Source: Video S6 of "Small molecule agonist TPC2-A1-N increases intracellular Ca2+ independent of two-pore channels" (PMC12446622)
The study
The authors test the small molecule TPC2-A1-N, described as an activator of the two-pore channel TPC2, on ion levels in cultured cells with or without two-pore channels (TPC1 and TPC2), which sit in endo-lysosomal membranes.

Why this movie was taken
It is one of two videos (V5 and V6) of mouse embryonic fibroblasts transfected with TPC1-GCaMP7f, a calcium sensor fused to the C terminus of TPC1 so that it sits on the cytosolic side of endo-lysosomal compartments (white, brighter when calcium rises). One video is probably wild type and the other TPC1/2 double knockout; this file is probably the knockout, but its caption does not say. Airyscan confocal live imaging, single panel, 37 °C, one image every 30 s; clock in min:s, 0:00 to 10:30. Cells start untreated in calcium-free buffer. By the methods, 20 µM TPC2-A1-N is added after about 2 min, 2.5 µM ionomycin (a calcium ionophore) from about 5:00, and calcium to 2 mM from about 7:30; printed labels name the step. Scale bar 5 µm.

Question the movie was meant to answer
Does the sensor signal change after each addition, how soon, and where in the cell?

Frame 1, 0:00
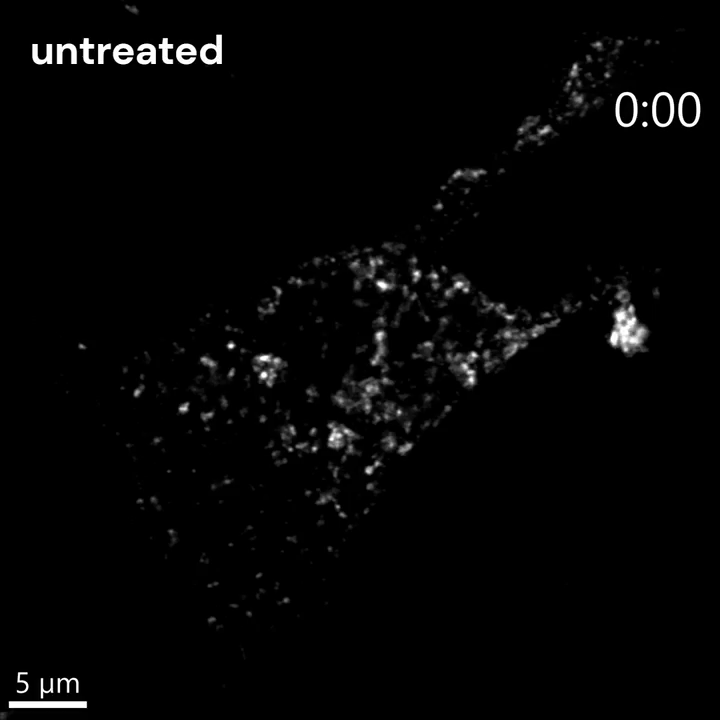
The fibroblast's endosomes and lysosomes are at rest, each carrying TPC1-GCaMP7f with its calcium sensor facing the cytosol. These acidic compartments store calcium, and two-pore channels in their membranes can pass sodium and calcium outward. The sensor should therefore report calcium close to the organelle surface, whether it leaks from that organelle or arrives from elsewhere.

In this untreated cell the signal sits on separate puncta and on clumps of vesicles through the cell body, sparser toward the broad, thin edge and extending into the narrow processes, with one intense cluster beside a process. The dark cytosol between them fits a membrane-tethered sensor. Brightness differences between organelles cannot yet be read as calcium differences, since sensor amount and vesicle crowding also matter; only change over time will tell.

With no external calcium, a rise after TPC2-A1-N would have to come from internal stores. If this is the double knockout, TPC2 is absent, although the sensor itself brings back TPC1 protein, so little response would suggest that the compound needs TPC2. Ionomycin, then restored calcium, will test whether the sensor can still respond, which is what would make a flat trace meaningful.

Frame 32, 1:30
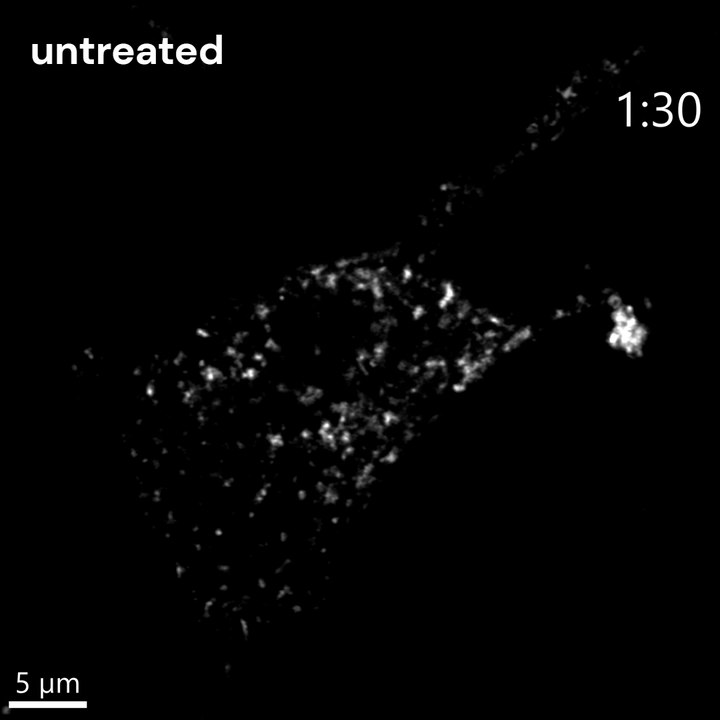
The resting cell keeps shuffling its endosomes and lysosomes, with no sustained cell-wide calcium rise, so this stretch serves as the baseline. Puncta and clumps in the cell body regroup from image to image while overall brightness stays similar. In other cells, motors carry such vesicles along microtubules at up to about a micrometre per second, so at 30 s spacing most cannot be followed individually. The intense cluster beside the shorter process barely moves or changes. A dark oval that vesicles skirt in the cell body is probably the nucleus.

The long process varies most: its distal vesicles brighten at 0:30, then become dimmer and sparser by 1:00 and stay so at 1:30. A brief local calcium rise could do this, but so could vesicles moving through or a thin process shifting out of focus. Without a calcium-independent reference these cannot be separated, so a convincing response to TPC2-A1-N should be larger, sustained, or shared by many organelles.

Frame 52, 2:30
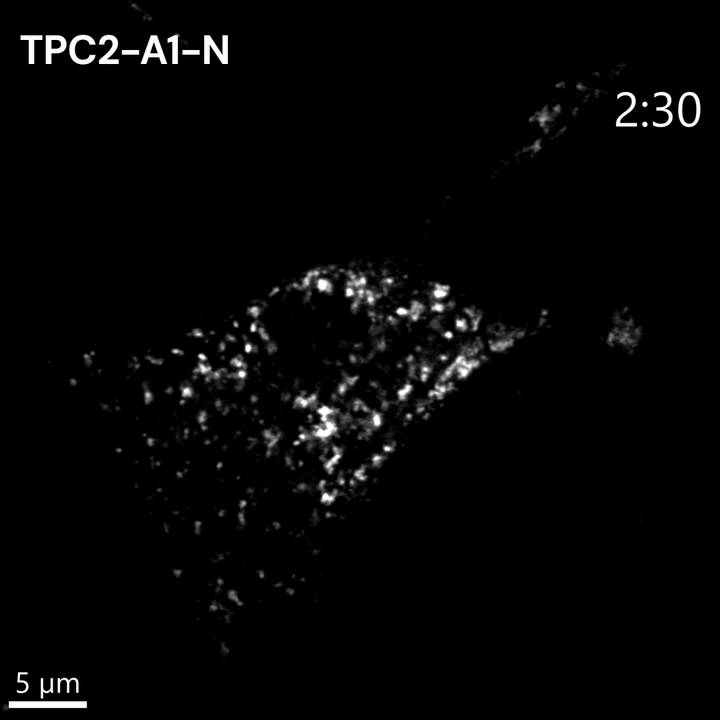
Calcium probably rises around the endo-lysosomes within the first 30 s step labelled TPC2-A1-N. Vesicles across the cell body brighten, so that its overall signal reaches about 1.7 times the untreated level, most strongly around the probable nucleus and along the edge leading to the shorter process. At 2:00 they still looked like baseline. With no calcium outside, stores must supply it. In other work the compound makes TPC2 pass calcium in a NAADP-like way and also mobilises the ER [PMC9346130, PMC13462750].

The companion cell (Video S5), of the other presumed genotype, brightens about threefold at the same step, in all regions and in neighbouring cells. The brightening therefore does not by itself mark a wild-type cell, and part of it may not need TPC2, although the sensor supplies TPC1 to both.

Here, however, the same step dims the intense cluster about fivefold and nearly empties the base of the long process, while vesicles at the thin edge change little. A calcium rise would not do that, so the addition may also have shifted the focal plane or this cell. A calcium rise and a focus change may be mixed, and persistence will be more telling.

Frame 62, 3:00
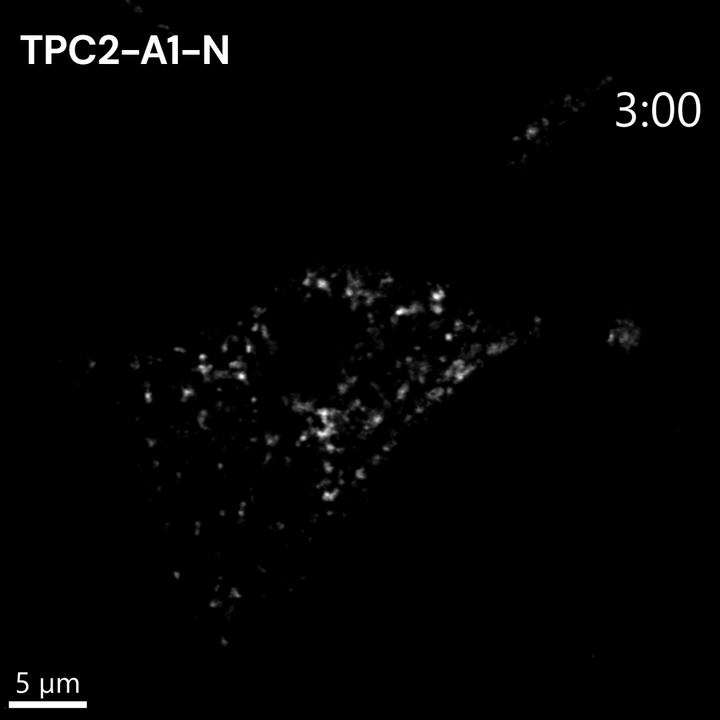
The endosomes and lysosomes stop shuffling as the brief signal collapses. Between 2:30 and 3:00 most vesicles stay in place, including the clump below the probable nucleus and those along the edge leading to the shorter process, whereas untreated vesicles rearranged in every 30 s step. The halt follows TPC2-A1-N rather than calcium-free buffer, in which they had been moving for two minutes, and the companion cell also becomes still at about this time. Loss of ATP, a brief calcium rise or acidification of the cytosol could stall motors; nothing here distinguishes them.

The sensor signal meanwhile drops below its untreated level, to about two thirds of it over the cell body. If the earlier rise was calcium, it was brief: pumps could clear it within 30 s, and the buffer offers none to replace it. A fall below baseline needs more, such as calcium lower than at rest, cytosolic acidification, which dims GCaMP, or a focal shift. The companion cell also loses its rise by 3:00, so focus alone is less likely. The long process dims as strongly as the body, and the diffuse patch beside the shorter process by about a third.

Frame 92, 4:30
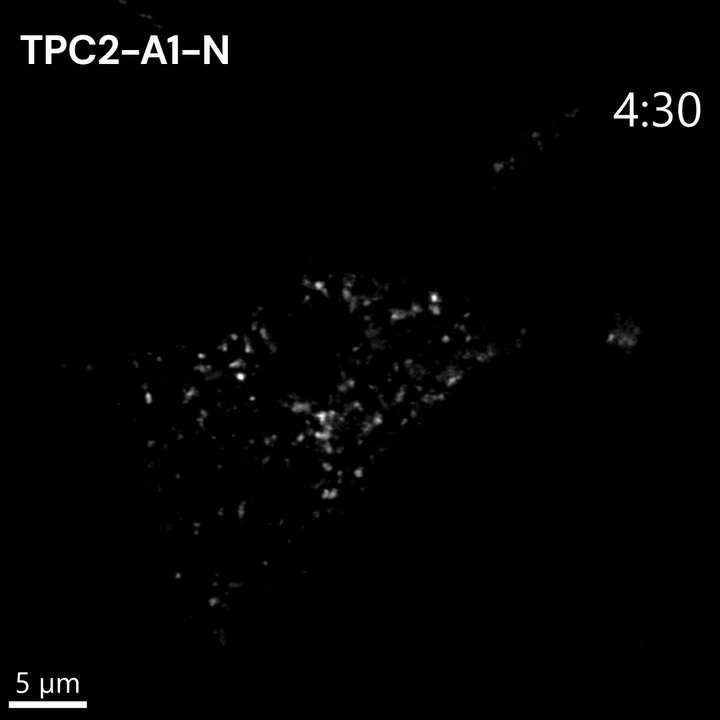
The organelles remain almost motionless and show no delayed calcium rise two minutes into TPC2-A1-N. Vesicles in the cell body keep their positions and most fade further, taking the body to less than half its untreated signal by 4:30, while a few left of the probable nucleus hold or gain a little. Vesicles near the shorter process fade most. Resting calcium may be falling, the cytosol may be acidifying, or parts of the cell may be leaving focus. Bleaching alone is unlikely, since the untreated signal was steady; the companion cell fades in the same way.

The cell is also shortening. Vesicles in the long process slide together toward the body, keeping their spacing, by about 3 µm in 90 s. With motor transport stalled elsewhere, this looks like the process itself retracting. Vesicles at the tip leading to the shorter process also shift inward, less so deeper in the body. The slide was absent during two untreated minutes in calcium-free buffer, so the compound or its addition is a plausible trigger, though adhesion weakening slowly without calcium could coincide.

The diffuse patch beyond that tip stays put, so it may not belong to the retracting cytoplasm, and its earlier dimming is weak evidence about this cell.

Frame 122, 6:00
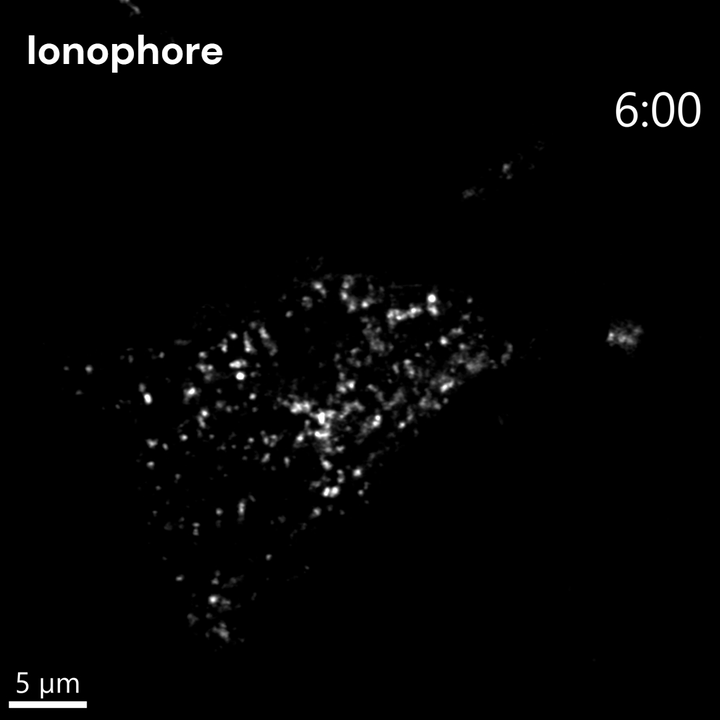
Ionomycin is probably leaking the calcium left in the cell's stores, and TPC1-GCaMP7f detects it at the endo-lysosome surface. At 5:00, the first new image after the label appears, vesicles are no brighter than at 4:30; by 5:30 the body's signal has roughly doubled, and at 6:00 it is still climbing. Calcium-free buffer makes entry an unlikely source. Ionomycin works poorly at acidic pH, which points to the ER, but the ER may already be partly drained: in other cells TPC2-A1-N empties it [PMC13462750], and in Videos S1 and S3 a sensor in an ER-like network goes dark after the compound. That could explain why this rise starts from a depressed signal and only returns the body to about its untreated level.

Vesicles in the thick perinuclear region and at the thin lower edge brighten in place, and faint ones become detectable. This argues against transport or a simple focus shift, although some focus contribution remains possible. The diffuse patch beyond the tip also gains by about half. The sensor can therefore still respond, so the lack of a sustained rise with TPC2-A1-N is not due to a dead reporter.

Vesicles in the long process gain little and keep sliding inward, about 2–3 µm in 90 s, continuing a retraction that began before ionomycin.

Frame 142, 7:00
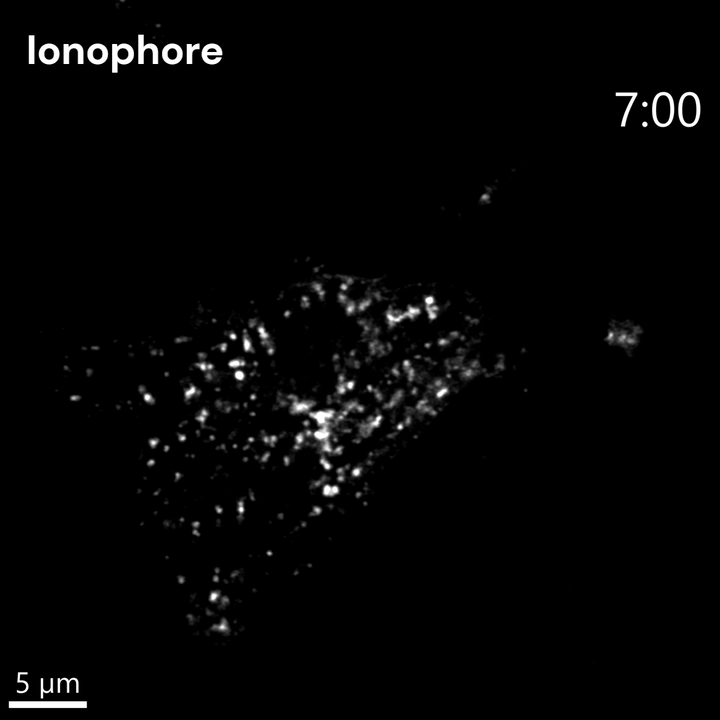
The calcium signal around the endosomes and lysosomes keeps creeping up, more slowly, and is levelling off by 7:00 about a fifth above its 6:00 value and some 1.3 times the untreated level. Vesicles in the perinuclear clump, left of the probable nucleus and at the lower edge brighten a little in nearly the same positions. Store release into calcium-free buffer usually fades as plasma-membrane pumps export the calcium, so ionomycin is probably still leaking stores, or clearance is slow. A lasting focus change could also contribute, because the sensor has no reference signal.

The response is not uniform: vesicles near the shorter process dim as that margin pulls inward, many by about a third, which could reflect falling calcium or cytoplasm leaving focus. In the long process, the brightest vesicle slides another 2 µm or so toward the body in 60 s while its inner neighbour nearly disappears. Retraction therefore continues without a clear change in pace.

Body vesicles were already holding position before ionomycin, so their stillness cannot be credited to it. Restored calcium should show how much sensor range remains.

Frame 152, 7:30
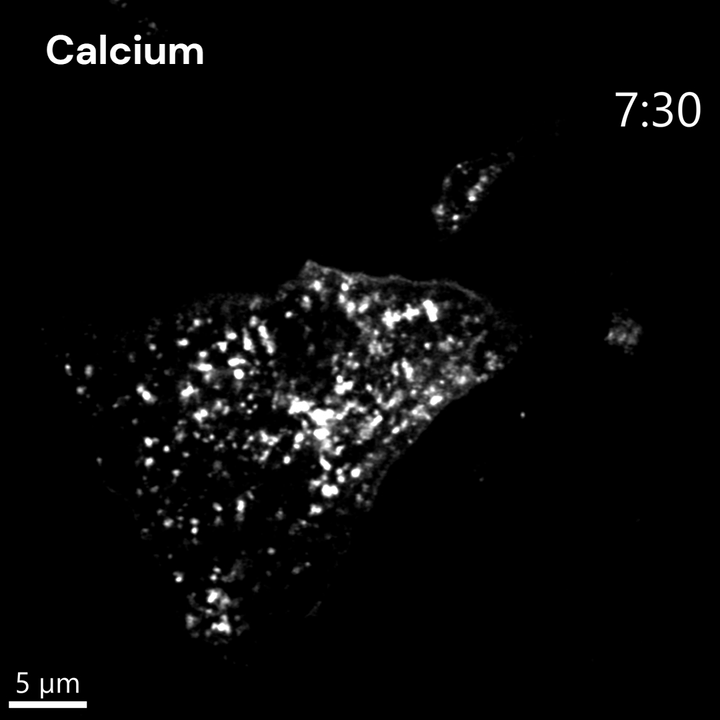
Calcium is now flooding in from outside, and TPC1-GCaMP7f reports it in the first new image after the calcium label appears. Ionomycin makes the plasma membrane permeable, which is probably the main route. Emptied stores could also open store-operated channels, although TPC2-A1-N suppresses that pathway in other cells [PMC13462750]. Vesicles throughout the body brighten in place, faint ones become detectable, and the body's signal more than doubles, so ionomycin alone had not used up the sensor's range.

The cell margin also lights up as a continuous rim along its upper and lower-right edges. Some sensor therefore probably sits at or near the plasma membrane, where entering calcium is highest. A faint upper line at 7:00 suggests it was already there, although new delivery by lysosome exocytosis is possible.

The long process, nearly empty at 7:00, now shows a spindle-shaped swelling outlined by vesicles. Its earlier emptying may therefore partly have been dim sensor, or lost focus, rather than departed vesicles. The diffuse patch beyond the shorter process does not brighten in this step, which argues against a general gain in brightness; since it did brighten with ionomycin, it may still contain responsive sensor.

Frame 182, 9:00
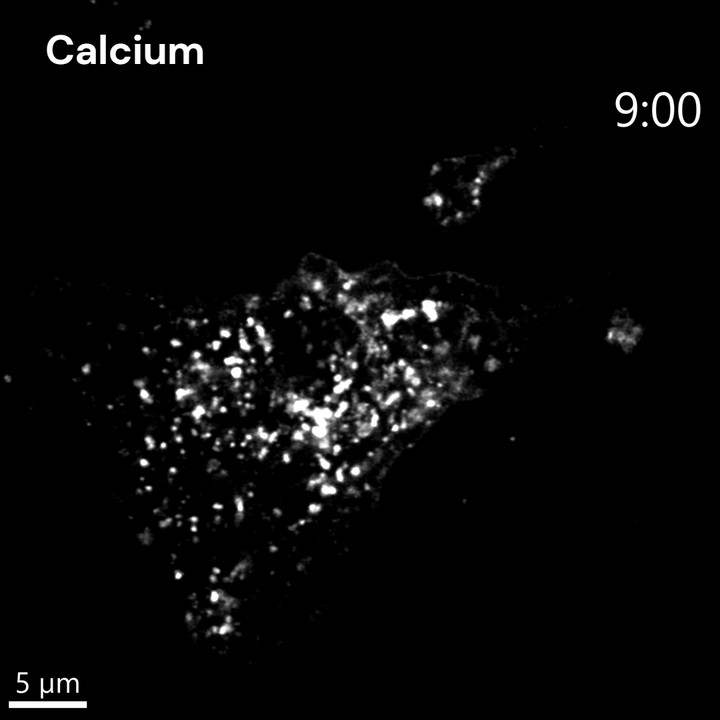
Calcium entry is probably continuing, because the endo-lysosomes of the cell body keep most of their high TPC1-GCaMP7f signal for another 90 s, mostly in place. The brightest vesicles are at or near the display limit, so further rises there could be hidden. The diffuse patch beyond the shorter process gains by nearly half at 8:00, one step later than the body. The marginal rim thins and dims by 9:00, to about half along the upper edge. Pumps may be lowering calcium beneath the membrane, but a moving or defocused edge would look similar.

The cell surface is now changing shape. The nearly straight upper margin develops a second bulge by 8:00 that broadens by 8:30 and persists, while the existing corner rounds outward. Beyond the left side of the body a faint, beaded margin also moves outward, by about 2 µm. High calcium can activate myosin and weaken membrane-cortex attachment, so these are probably blebs or ruffles.

In the long process, the swelling widens from about 3 to nearly 4 µm, with vesicles around a dark centre. It makes little further progress toward the body, so the earlier retraction has slowed or stalled. Local swelling is plausible, although calcium's role is unproven.

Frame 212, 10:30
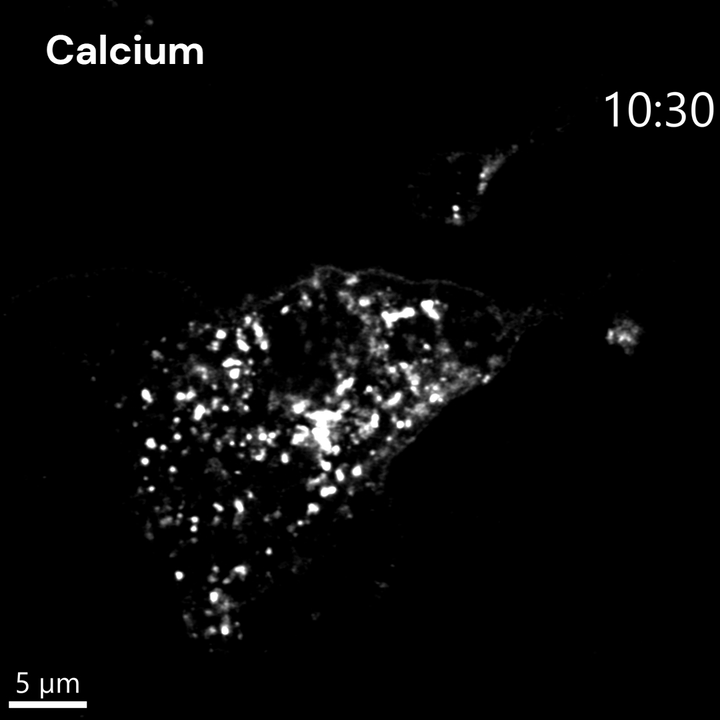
The fibroblast probably remains loaded with calcium. Vesicles in the cell body keep their high TPC1-GCaMP7f signal, mostly in place, through 10:30, three minutes after calcium was restored, although saturation could hide modest changes.

The surface is still remodelling. The corner of the upper margin forms a faint, nearly vesicle-free bulge by 9:30, about 2.5 µm across at 10:00, then is gone at 10:30, leaving a smooth rim. This fits a bleb, in which membrane lifts off the cortex and actomyosin pulls it back, though it may have left focus. The neighbouring bulge flattens too. To the left, the cell's faint beaded margin moves about 1 µm further out into a broad arc, while most vesicles inside it disappear, as if membrane were lifting away from organelle-bearing cytoplasm. Because the rim is distinct again along the upper and lower-right edges, its dimming at 9:00 was more likely focus or edge movement than lasting calcium clearance.

The swelling in the long process loses most vesicles from its body-facing side, through transport or defocus.

Overall, ionomycin and restored calcium gave lasting rises; TPC2-A1-N gave a brief rise, then stillness and a signal below baseline. The companion cell shows the same brief sequence, so it cannot reveal genotype.

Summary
TPC1-GCaMP7f sits on the fibroblast's endosomes and lysosomes and reports calcium at their cytosolic surface, whether it comes from that organelle, another store or outside. From 0:00 to 2:00 the vesicles shuffled without a sustained rise. At 2:30, with TPC2-A1-N, the cell body brightened about 1.7-fold, but the base of the long process and the isolated cluster dimmed. By 3:00 the gain was gone, the signal was below its untreated level and the vesicles had almost stopped moving; by 5:00 it was under half, while the long process retracted. Ionomycin roughly doubled the signal in place by 5:30, and it climbed slowly to 7:00, to about 1.3 times the untreated level. Restored calcium then entered across the permeabilised plasma membrane: at 7:30 the body signal more than doubled and a rim appeared at the cell margin. Vesicles stayed bright to 10:30, some at the display limit, while the surface bulged and the process swelled.

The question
The movie answers it partly. After TPC2-A1-N, perinuclear and edge vesicles brighten within the first 30 s step (2:30) and lose it by 3:00, then fade below baseline. Dimming elsewhere at 2:30 allows a focus contribution, but the companion cell (Video S5) brightens about threefold everywhere at the same step, then also fades and goes still, so a brief store release is likely. Ionomycin gave a sustained but modest rise within about 30–60 s of its label (perinuclear and lower-edge vesicles, 5:30–7:00). Calcium gave the largest rise in the first new image after its label, in vesicles and at the margin (7:30–10:30). The sensor therefore worked. Because both cells share the brief response, it does not identify the knockout, and part of it may not need TPC2; the sensor's own TPC1, two cells and no vehicle step in either leave this open.

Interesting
First, vesicle traffic stops between 2:30 and 3:00 and stays stopped, after two minutes of movement in the same calcium-free buffer (arrest very sure, cause unsure). In Videos S1 and S3, a sensor in an ER-like network goes dark within about two minutes of the compound, a far steeper loss than under DMSO. ER calcium release, lost ATP or an acidified cytosol could all contribute. ATP and pH sensors, a calcium chelator and a vehicle step would separate these.

Second, the margin lights up as a rim at 7:30. Some sensor probably reaches the plasma membrane, through overexpression or lysosome exocytosis (moderately sure). A surface-membrane dye and surface LAMP1 staining before and after calcium would tell.

Third, the long process retracts from about 2:30, at roughly 2 µm per minute, then stalls and swells after calcium; the cell's left margin moves outward from about 8:00 into a broad arc that loses its vesicles by 10:30. Calcium-driven contraction, blebbing or osmotic swelling could explain this (movement fairly sure, causes unsure). Membrane and actin markers, a volume dye and blebbistatin would test it.

